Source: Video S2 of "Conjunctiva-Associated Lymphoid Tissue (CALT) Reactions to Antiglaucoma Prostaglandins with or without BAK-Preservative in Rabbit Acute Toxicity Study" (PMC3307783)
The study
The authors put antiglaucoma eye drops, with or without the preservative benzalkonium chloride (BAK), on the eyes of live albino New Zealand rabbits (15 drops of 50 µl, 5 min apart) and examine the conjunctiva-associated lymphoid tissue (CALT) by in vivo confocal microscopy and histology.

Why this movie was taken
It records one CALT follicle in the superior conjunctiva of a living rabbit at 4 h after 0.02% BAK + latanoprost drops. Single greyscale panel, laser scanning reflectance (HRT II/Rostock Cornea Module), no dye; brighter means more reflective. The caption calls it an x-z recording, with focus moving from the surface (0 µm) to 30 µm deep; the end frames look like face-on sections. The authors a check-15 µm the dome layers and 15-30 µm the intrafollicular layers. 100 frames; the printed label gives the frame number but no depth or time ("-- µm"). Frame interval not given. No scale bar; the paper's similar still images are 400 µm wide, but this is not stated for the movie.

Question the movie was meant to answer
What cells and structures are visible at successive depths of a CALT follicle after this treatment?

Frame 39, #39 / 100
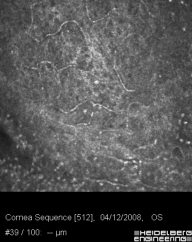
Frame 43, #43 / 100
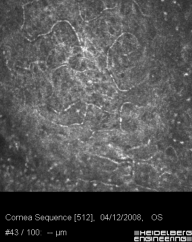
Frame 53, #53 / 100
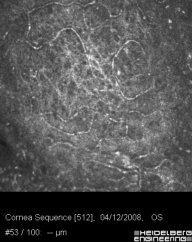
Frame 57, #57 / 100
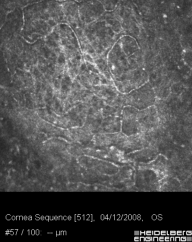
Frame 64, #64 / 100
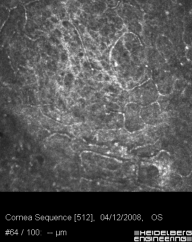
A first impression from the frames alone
Intermittent filling of single capillary-like segments, suggesting label-free blood-cell traffic over a CALT follicle. Frames: the ring's vertical strand is beaded at 43, continuous at 49-51, broken at 53 and joined again at 54-57. The adjoining side arm shortens to dots and recovers, and bright bodies flash for about a frame. Neighbouring tissue and the lodged cell in the loop stay in place. Inference: a one-way focus change should brighten or dim a segment once, so alternating blood cells and plasma gaps fit better. If so, follicular microvessel perfusion could be read from an ordinary reflectance scan. Speckle on bright strands and small depth jitter remain possible.

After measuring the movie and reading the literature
Cells flicker through tiny vessels over eye follicle
In a dye-free scan of one lymphoid follicle in a living rabbit's conjunctiva, thin looping threads repeatedly brighten and fade while similar neighbouring fibres stay steady, which fits cells passing through tiny vessels; the authors already reported such circulation and called the vessels lymphatic.

What cannot be tested comes first: with no dye, vessel marker, fixed depth or frame interval, this movie cannot show whether the vessels carry blood or lymph, which cells move, how fast, or whether flow truly stops.

As focus descends into this follicle it meets thin, looping threads over a fine fibre network. The first reader thought some threads empty and refill. In this follicle that is right. All 8 of 8 traced threads flicker more than network ridges matched for brightness and contrast, by 1.66 to 3.58 times. Repeated dips with recovery occur in 24 of 51 thread bins but 1 of 25 network bins. About half the thread bins therefore show none: the effect is strong in the ring's vertical strand and side arm, weak in the branched thread. One side-arm spot flashes in 8 of 26 frames.

Imperfect focus contributes. The loop and branch follow frame sharpness (r about 0.75), and the side arm partly follows one network path (r=0.59). One network path also has absolute flicker above two threads, although it runs onto the loop. But neighbouring ring segments change out of step (strand versus arch r=-0.54), and simulated shake, blur and depth jitter do not reproduce the difference. That simulation may understate jitter for threads thinner in depth than the network. Cells moving through thin vessels remain the best explanation, about 90%.

A second, deeper thread in the same movie behaves alike, with 5 events in 8 bins against 0 in 26. The only other movie at this depth, S4, does not: 0 of 3 threads, although added synthetic beads were detected. Its threads may be unperfused vessels, nerves or fibres. The finding rests on one follicle.

Blood capillaries seem likelier than lymphatics from shape and frequent refilling, about 70%, but this is inference. An apparent rhythm was not significant, and width is at the sampling limit.

The source paper already reports bright patterns, possibly immune cells, circulating at high speed inside lymphatic vessels, and captions this movie accordingly. I opened all five figures: Figures 2F, 2H and 3E show such threads as stills, and none contains a vessel marker. Dye-free reflectance video of single-file blood cells in skin capillaries is also published. Only the measurement and the untested blood reading are additional.

Conclusion: a real observation, cell traffic supported, vessel type open, essentially already reported. Fixed-depth recording with intravenous dextran and CD31/LYVE-1 staining would decide.

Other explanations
1. Lymphatic vessels carrying leukocytes (the authors' reading), about 30% of the vessel case. For: source text and S2 caption. Against: capillary-like shape, frequent refilling; neither is decisive. No vessel marker appears in any of the five figures.
2. Focus/depth jitter, blur or registration error as main cause, about 7%. For: loop and branch follow sharpness (r 0.75, 0.76) and some threads follow network paths. Against: out-of-step segments, matched fibres, simulations. A partial contribution is likely.
3. Speckle or noise on bright strands, about 2%. Against: 8 of 8 threads exceed matched ridges.
4. Beaded nerve fibres, about 1%. Fixed beads should not flash between frames (established knowledge). The steady S4 threads could be nerves, fibres or unperfused vessels.
5. True stalling versus sparse cells sampled at an unknown interval: cannot be separated.

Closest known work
Nearest opened: PMC3307783 (the source): same movie, same phenomenon (cells circulating in follicle vessels); differs in calling them lymphatic and giving no measurement. What is left as new is only the measured flicker with matched-fibre control and the untested blood-capillary reading.
PMC2742389 (opened): dye-free reflectance confocal video of single-file blood cells in human skin and graft capillaries; same readout, other tissue.
PMC12547920 (opened): leukocytes travelling in tumour vessels by reflectance confocal.
PMC3869694 (opened): mouse CALT has blood vessels, high endothelial venules and lymphatics next to the follicle, so either vessel type is plausible.
PMC11529254 (opened): conjunctival IVCM review; vessels with bright immune cells; no follicle perfusion in the passages read.
PMC5784693 and PMC11076635 (opened): nothing on vessel flow in the passages returned.
Liang et al. 2010 IOVS (not opened; described): cell circulation in lymph vessels of rabbit CALT after LPS/TNF.

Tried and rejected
Heartbeat-like rhythm in side-arm flashes: peak 0.39 cycles/frame, permutation p=0.16, rejected. Whole-frame brightness or sharpness as driver of the side-arm spot: r=0.16 and -0.12, rejected. Repeat in S4: 0 of 3 threads. First averaged trace of the deep S2 thread was inconclusive; path kymograph then showed 5 events in 8 bins. S4 'down' path has a high flicker/mean (0.39) only because its contrast is low (9.8); absolute flicker is at network level (3.8). The deep S2 thread also has low contrast (15.9), but its absolute flicker is high (10.2 vs 3.9-4.5). Vessel width as discriminator: about 2 px, at the sampling limit. Flow direction and speed: not measured.

